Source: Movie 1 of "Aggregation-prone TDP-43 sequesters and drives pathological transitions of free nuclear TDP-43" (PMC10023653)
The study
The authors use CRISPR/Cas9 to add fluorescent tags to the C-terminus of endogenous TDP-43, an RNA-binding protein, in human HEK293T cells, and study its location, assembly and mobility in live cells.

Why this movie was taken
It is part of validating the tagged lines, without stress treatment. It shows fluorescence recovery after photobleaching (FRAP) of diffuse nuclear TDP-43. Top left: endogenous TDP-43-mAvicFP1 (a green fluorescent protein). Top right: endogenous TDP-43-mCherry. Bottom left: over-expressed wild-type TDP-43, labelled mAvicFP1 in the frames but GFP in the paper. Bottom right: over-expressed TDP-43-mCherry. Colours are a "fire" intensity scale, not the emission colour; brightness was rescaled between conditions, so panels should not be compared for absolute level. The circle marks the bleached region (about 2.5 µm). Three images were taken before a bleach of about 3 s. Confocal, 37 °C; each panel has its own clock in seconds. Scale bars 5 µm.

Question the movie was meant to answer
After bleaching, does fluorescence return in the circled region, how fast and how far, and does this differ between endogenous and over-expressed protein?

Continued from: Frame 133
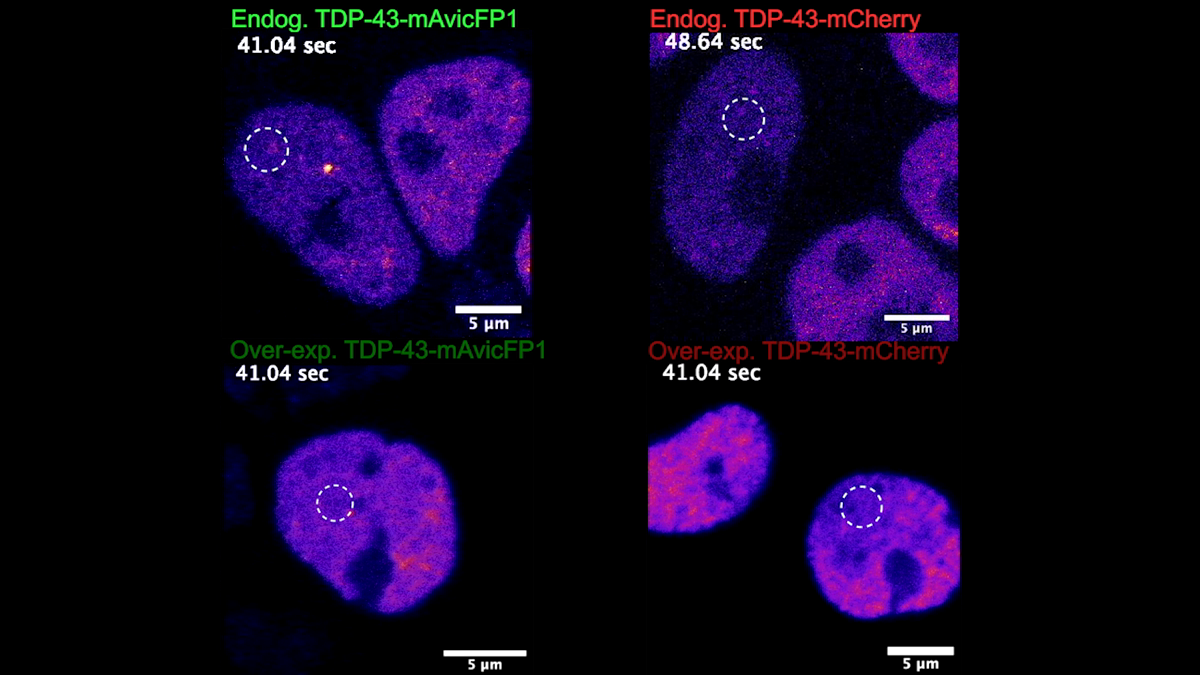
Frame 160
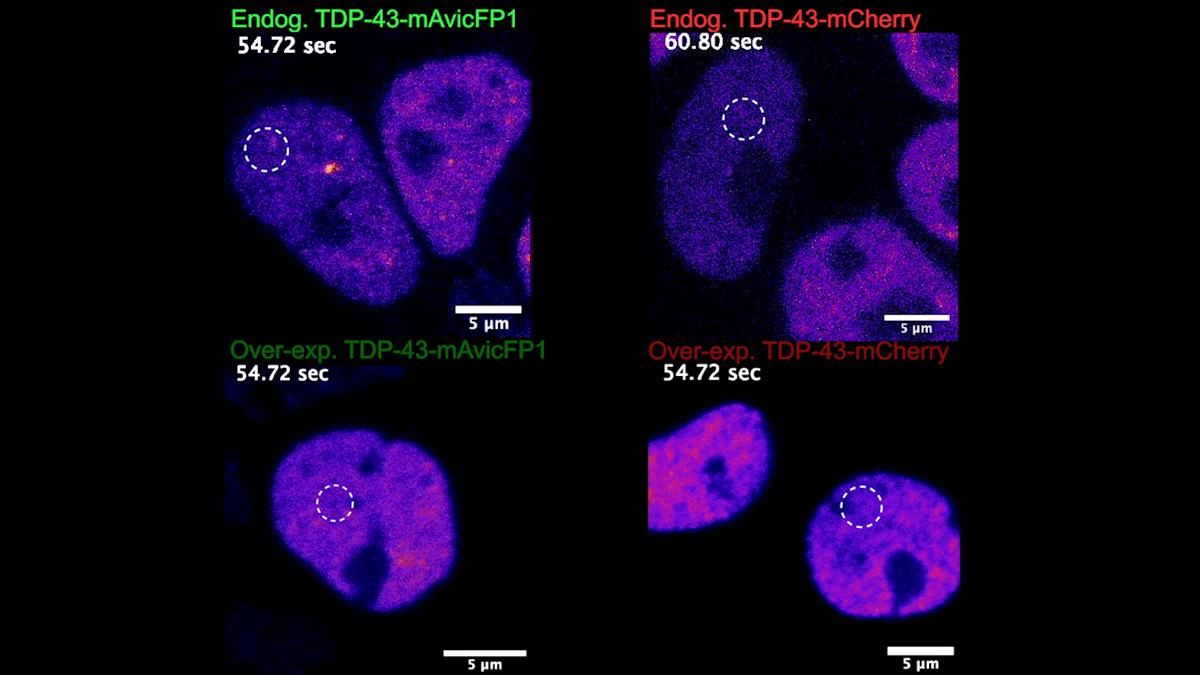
TDP-43 is close to evenly mixed in the two endogenous nuclei, while net flow continues in the over-expressed ones. At 54.72 s the bleached side of both over-expressed nuclei is still roughly 20-25% below the far side, relative to the starting pattern. The over-expressed mAvicFP1 nucleus has lost less than half of the gradient it had just after the bleach, whereas over-expressed mCherry, which began with a steeper one, has lost more of it. Both circles match the nucleoplasm around them, so diffuse protein has refilled the spots themselves.

In over-expressed mCherry the mottling stays clear on the unbleached side but remains muted near the spot, where it does not match the pattern seen before bleaching. This gives no evidence that returning molecules have reoccupied the same sites, though a shift in depth could also have changed the pattern there.

Both endogenous nuclei hold their plateau. They and their neighbours are slowly losing signal to imaging light, but the ratio between them is steady, so import and synthesis add no visible signal within about a minute. In endogenous mCherry the nucleolus looks sharper, but the neighbouring nucleus also changes its outline and nucleolar view, so slight nuclear or focus drift is likelier than renewed exclusion. The brightest mAvicFP1 focus looks broader and less regular, within its usual flicker, so this is not evidence of remodelling.

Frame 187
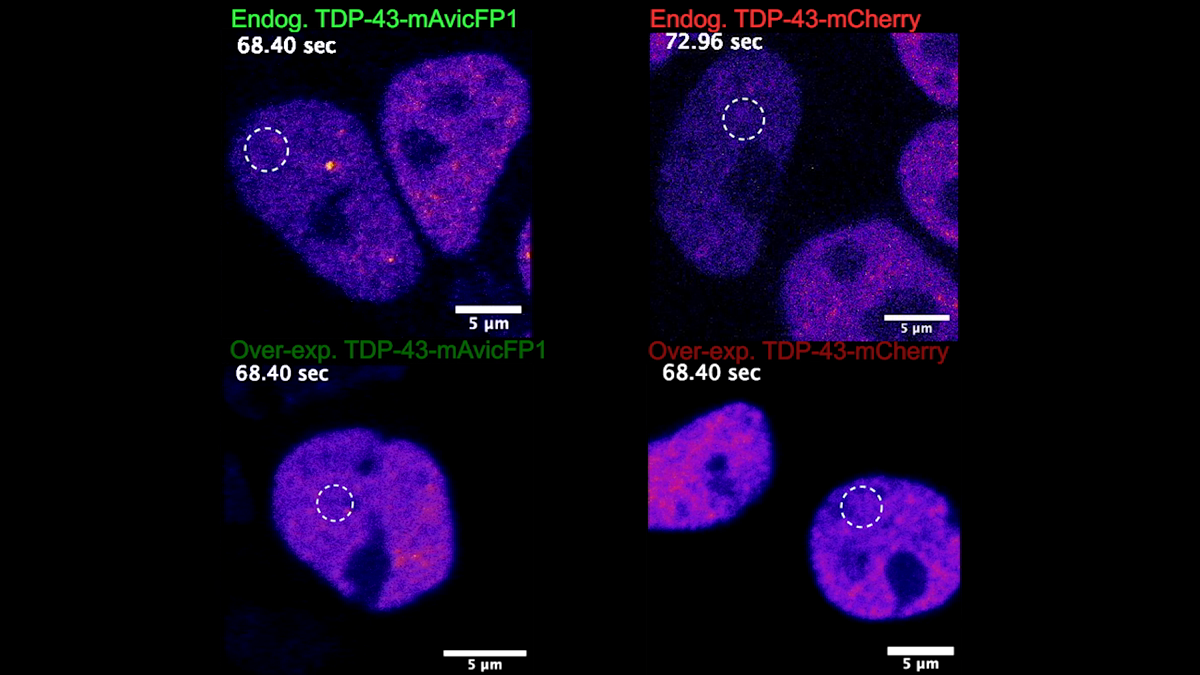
TDP-43 has settled into a mixed steady state in the endogenous nuclei and is approaching one in the over-expressed nuclei: molecules presumably still exchange, but the flows nearly balance, so the pattern barely changes. The circles stay close to their surroundings. The far side keeps an excess of very roughly 15-25% in the over-expressed nuclei, larger in mAvicFP1. Part of the mAvicFP1 excess is a small patch beside the large nucleolus that was already there before bleaching and keeps its place, so it is a local enrichment rather than leftover gradient. Both endogenous nuclei remain dimmer than their neighbours, with no visible resupply by import or synthesis.

In the endogenous mAvicFP1 nucleus, a second small focus toward the far end sharpens and fades from image to image, clear near 59, 64 and 68.40 s but weaker at 62.32 s. TDP-43 was already enriched at this site before bleaching, and it briefly sharpened near 49 s as well, so this is more likely a lasting body moving slightly through the thin focal plane than new TDP-43 gathering there. The brightest focus is compact again. Neither focus was selectively bleached, so their turnover cannot be read here.

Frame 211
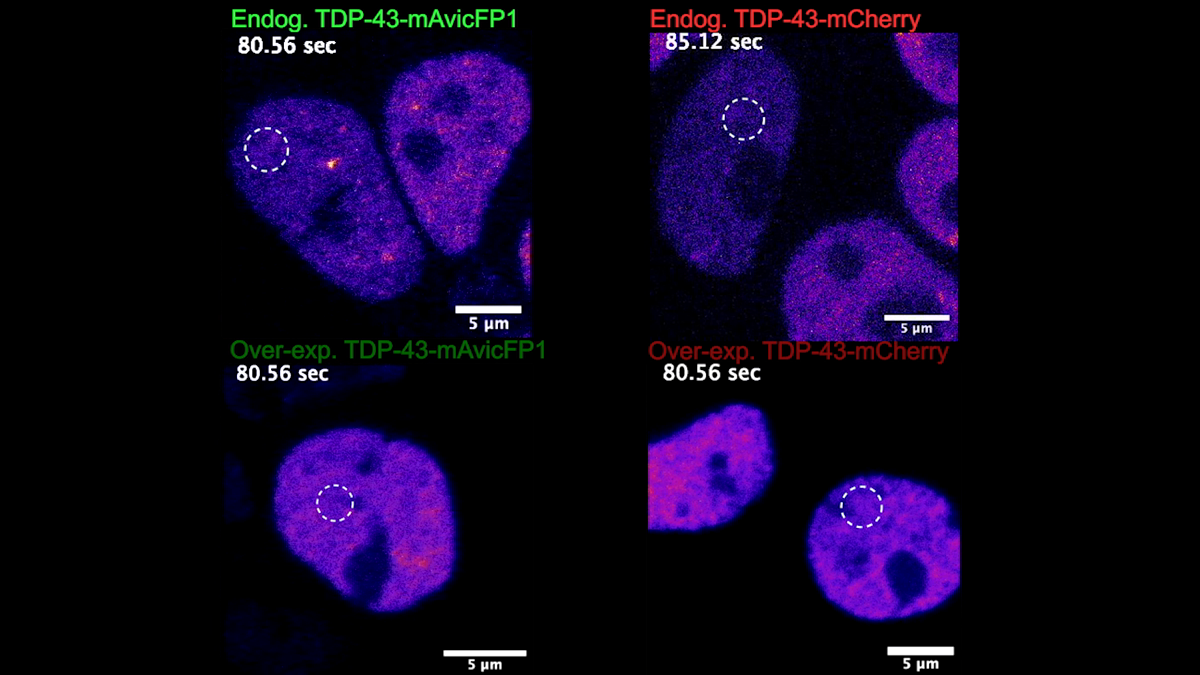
TDP-43 stays close to its mixed steady state: no bleached circle shows further net recovery, and both endogenous nuclei remain dimmer than their neighbours. The over-expressed nuclei have flattened further but keep a small far-side excess, roughly 10-20% relative to the starting pattern. In over-expressed mAvicFP1, the patch beside the large nucleolus stays about one and a half times as bright as the far nucleoplasm, as before bleaching, which strengthens its reading as a local enrichment, perhaps on RNA or chromatin.

The second focus in the endogenous mAvicFP1 nucleus is again a broader, weaker patch at 80.56 s. A focus in the unbleached neighbour also varies in prominence, so such flicker does not depend on bleaching and probably reflects small movements in depth and photon noise.

Most diffuse TDP-43 thus appears mobile in both endogenous and over-expressed examples. The spots themselves refilled on a similar timescale in all four nuclei, while gradients across the nucleus lasted longer in the over-expressed pair even though those nuclei are smaller. Single cells with different geometry and bleach depth cannot establish slower mobility; that needs curves normalised across many nuclei.

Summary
TDP-43 stays concentrated in the nucleoplasm and low in nucleoli, yet this stable pattern hides mobile molecules that probably alternate between diffusion and brief binding to RNA or to each other. The pattern is steady before bleaching (0-3.04 s). By 4.56 s the bleach has darkened each spot to about 10-25% of its starting level, with a wide dim zone around it and, in endogenous mCherry, the whole nucleus, probably because molecules cycled through the beam during the pulse. TDP-43 from the unbleached side then refills the circles: half of the eventual gain takes roughly 6-8 s in all four nuclei, and by about 27 s the circles match nearby nucleoplasm. Mixing across whole nuclei takes longer. Both endogenous nuclei are nearly even by about 35-40 s, whereas the over-expressed nuclei still show differences of 20-25% between the two sides at about 55 s and 10-20% at 80.56 s. Imaging light dims even unbleached neighbours, by about 15-30% by the end. The ratio of each endogenous nucleus to its neighbours stays nearly constant, so import and synthesis visibly restore little in that time.

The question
The movie answers this partly. Fluorescence returns in all four circles within tens of seconds, so most diffuse TDP-43 is mobile, and local refilling is about equally fast for endogenous and over-expressed protein. Absolute recovery is incomplete: the circles level off at about 40-60% of their starting signal. Loss of 30-45% of each nucleus's signal during the bleach, plus imaging bleach, explains much of that, so the immobile fraction cannot be read by eye. Gradients across the nucleus last about twice as long in the over-expressed pair, although those nuclei are smaller, which hints at slower long-range exchange. With one nucleus per condition and different geometry and bleach depth, a real difference needs normalised curves from many nuclei.

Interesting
1. In over-expressed mAvicFP1 at 13.68 s, the bright-dim boundary runs from a notch in the nuclear outline toward the large nucleolus. The circle evens out with its own half within about 10 s, while the step between the halves hardly changes until about 18 s. A fold and the nucleolus may together narrow the diffusion path. Confidence is moderate. Test with 3D imaging of the lamina, and by bleaching each lobe with inert GFP as a control.

2. The bleached endogenous mAvicFP1 site held a focus that made it about 55% brighter than its surroundings; afterwards it regains only a 10-20% excess by 41.04-80.56 s, though the nucleoplasm around it has stopped changing. In the paper's companion movie, a bleached physiological punctum regains about a fifth of its lost displayed signal within about 35 s. TDP-43 in foci may therefore exchange more slowly than diffuse protein. Confidence is low to moderate, since foci flicker with depth and noise. Test by bleaching single foci in z-stacks, with paraspeckle and Cajal-body markers.

3. Over-expressed mCherry keeps its mottling on the unbleached side, but near the spot the returning protein stays smoother and does not match the pattern seen before bleaching. Sites there may refill more slowly than the diffuse pool, or the nucleus may have shifted in depth. Confidence is low. Test by correlating patterns before and after bleaching in z-stacks, using RNA-binding mutants, transcription inhibition and chromatin labelling.

